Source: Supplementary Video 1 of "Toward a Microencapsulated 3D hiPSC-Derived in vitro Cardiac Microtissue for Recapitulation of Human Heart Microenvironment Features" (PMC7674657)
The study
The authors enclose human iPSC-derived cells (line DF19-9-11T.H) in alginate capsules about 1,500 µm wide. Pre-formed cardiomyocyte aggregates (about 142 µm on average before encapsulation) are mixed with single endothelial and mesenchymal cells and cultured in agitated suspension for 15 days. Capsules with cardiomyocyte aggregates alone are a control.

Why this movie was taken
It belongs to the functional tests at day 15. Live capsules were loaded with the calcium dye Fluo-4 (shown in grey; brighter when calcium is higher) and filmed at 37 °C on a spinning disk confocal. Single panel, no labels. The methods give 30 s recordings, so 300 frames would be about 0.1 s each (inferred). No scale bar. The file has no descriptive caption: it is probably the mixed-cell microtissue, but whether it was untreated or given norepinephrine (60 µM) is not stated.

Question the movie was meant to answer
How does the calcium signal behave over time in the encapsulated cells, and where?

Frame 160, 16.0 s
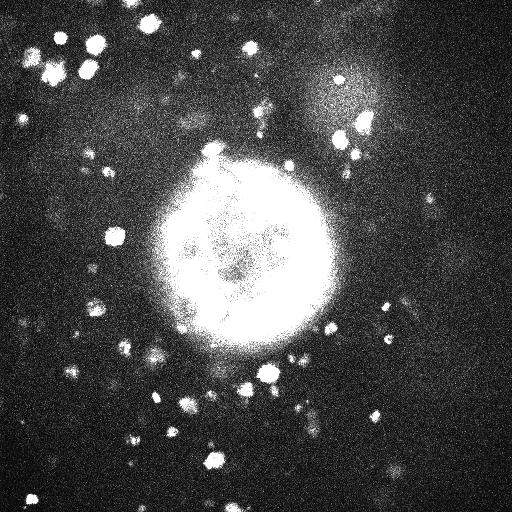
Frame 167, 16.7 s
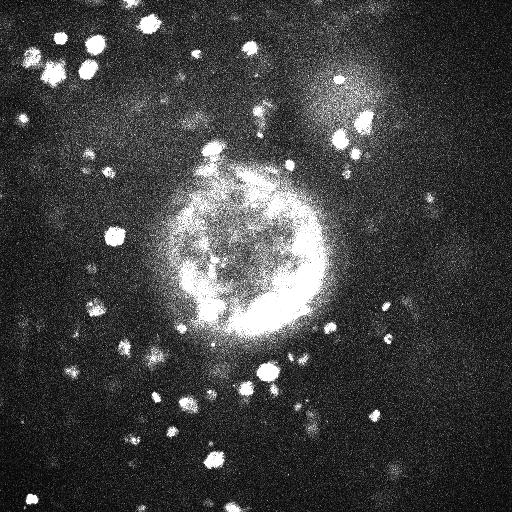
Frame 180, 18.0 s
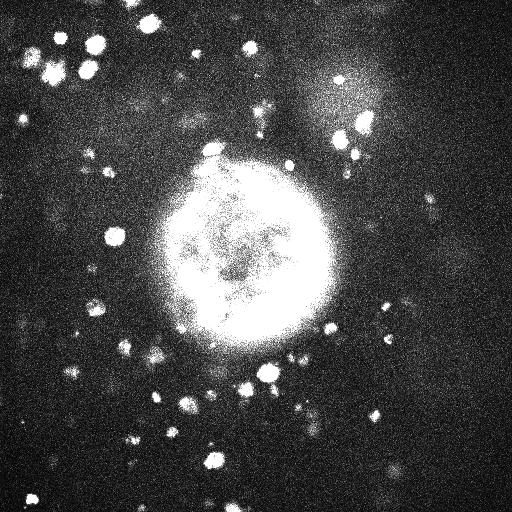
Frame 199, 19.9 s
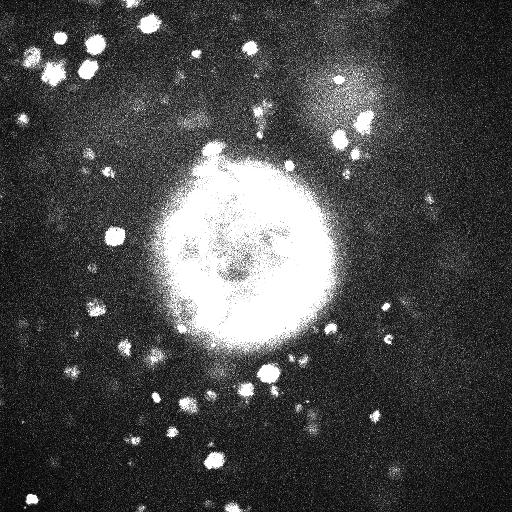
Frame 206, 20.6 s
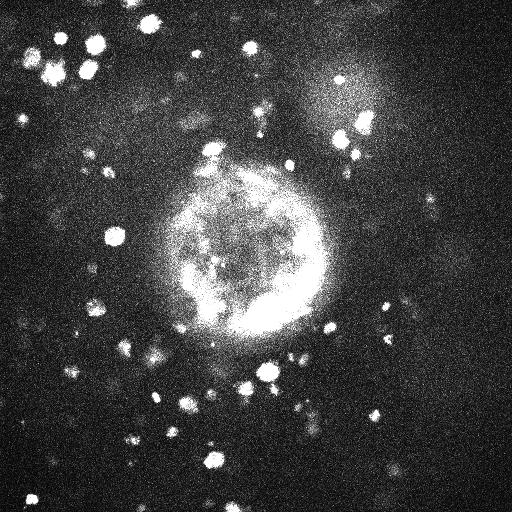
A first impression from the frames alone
Calcium may rise uniformly but fall as a mosaic, so core cells may differ in clearance. In partly risen frames (15.4 and 29.1 s) the core is lifted rather smoothly and keeps its resting pattern. In falling frames (2.5, 10.1, 10.2, 16.0, 18.0, 24.0 and 30.0 s) the core is patchier, with the same lower-central patch darkest beat after beat. That patch is not clearly the darkest part at rest. The kymograph shows the same offset: the band that emerges first from each transient lies below the band that is darkest at rest. If every region followed one time course, rising and falling frames of similar brightness should have the same pattern. Earlier notes judged them closely similar, and this comparison questions that. By inference, coupled cells share the electrical trigger but differ in action potential duration, SERCA activity or release size. Movement is a serious alternative, because the tissue is contracted or relaxing in the falling frames and not in the rising ones.

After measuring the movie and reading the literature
Heart-cell ball brightens together, dims in patches
In one beating ball of human stem-cell-derived heart cells the calcium glow comes on across the core within about a tenth of a second but fades sooner in some parts than in others, in the same order on nearly every beat; movement of the tissue in depth could still explain part of this.

What cannot be tested comes first: there is one aggregate, one plane, one clipped single-wavelength dye and no contraction block. Movement in depth is not excluded and no mechanism is shown.

Heart cells in an aggregate share a trigger; the question is whether they also lose their calcium signal together. Here, as far as the pixels go, they do not. I compared frames caught partway up with frames partway down at the same core brightness (201.7 and 203.9). Over 170 core blocks the rising pattern repeats (r=0.74) and the falling pattern repeats (r=0.94), but they are unrelated (r=0.07). Measured above its own resting level, the lower-central patch is brighter than the lower core in 5 of 5 rising frames and in 0 of 16 and 0 of 14 falling frames.

The firmest part does not depend on rising frames: the upper core fades faster than the lower core in 16 of 16 beats, with time constants of 0.137 and 0.320 s. Since the upper core also has the larger rise, a smaller transient is not the reason.

The patch itself is weaker evidence. It is already the darkest of the compared regions at rest (52 of 52 frames), against the first reader. Its tail beats the centre in only 11 of 16 beats, and a neighbouring square in only 5 of 16. It parts from the rest early, when the core is still displaced by up to 2 px, which is just when movement could carry dark tissue into the plane. Bright internal specks match their resting pattern at only 0.63-0.88 in phase 6, reaching 0.87-0.96 by phase 8.

Movement explains the upper-lower difference less well. The core is back within 0.1 px at phase 7 while the lower core is about 91 grey levels above rest, and 63 at phase 8; an affine warp of the rising map hardly helps (0.856 to 0.864). I put regional kinetics at 65% and movement at 25%. Whether clearance, action potential length, release size, dye load or cell type differs is untested. Because the rise lasts about one frame, part-risen frames blend rest and peak, so uniform onset is not shown.

The paper treats each aggregate as one region and shows no spatial decay data (supplement legend). Regional recovery differences are known in human stem-cell clusters by voltage (PMC4700458) and between neighbouring mouse myocytes by calcium (PMC4290493). What is left is a modest single case.

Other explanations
1. Movement in depth or local non-affine shift as main cause: about 25%. For: early patch change coincides with the contracted phase; specks not fully matched at F6. Against: in-plane position restored while upper-lower differences persist to phases 8-12; affine warp useless. Not testable in depth.
2. Smaller amplitude, same time course: under 5% for upper versus lower (large rise yet fast fade, 16/16); for the patch tail alone it is not excluded (11/16 and 5/16 against centre).
3. Clipping and noise as whole cause: under 5%. It compresses lower/right in F6, so it would hide rather than make the difference; it also affects the upper rise value (25% clipped).
4. Exposure blending: an upstroke takes about one frame, so a part-risen frame mixes rest and peak. This explains its smooth look and means uniform onset is not shown; it does not explain the tails.
5. Dye saturation or buffering: possible contributor, about 15%, untested.
6. Out-of-focus rim light: likely contributor to the slow lower core beside the bright rim.
7. Patch is a non-myocyte or a void seen in contraction: cannot tell.

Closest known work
Nearest: PMC4700458 (passages read): action potential maps of human ES-cell cardiac clusters, regions of long and short duration inside one paced cluster. Same: coupled human stem-cell cardiac tissue with regionally different recovery. Differs: voltage not calcium, similar durations over about 100 um and differences over mm.
PMC4290493 (passages read): spinning disc calcium imaging in intact mouse heart; simultaneous neighbours differ 15-25% in amplitude and 30-60% in decay constant. Same: beat-registered calcium, unequal decay between synchronous cells. Differs: adult mouse, faster sampling.
PMC9970973 (passages read): synchronised co-cultured adult rat and hiPSC cells, slower decay in hiPSC cells.
PMC5754453, PMC7264405 (search listings only): motion as confounder.
Left as new: only a calcium-decay difference between regions tens of pixels apart inside one small encapsulated human aggregate, n=1. Nothing equivalent turned up in my searches of open titles and abstracts, which is weak evidence of absence.

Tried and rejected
Small-block 8/6 ratio map: noisy. Free-baseline tail fits: spread inflated by a -15 offset for the lower core, replaced by fixed baseline. Claim that the patch fades faster than its nearest neighbours: withdrawn (11/16 and 5/16 against centre). Claim of a threefold range and sharp cell borders as proof of separate cells: withdrawn. Peak-phase tracking: biased by brightening. Affine shift and amplitude-only accounts of upper versus lower: rejected. Depth movement and simultaneous onset at cell level: not testable.

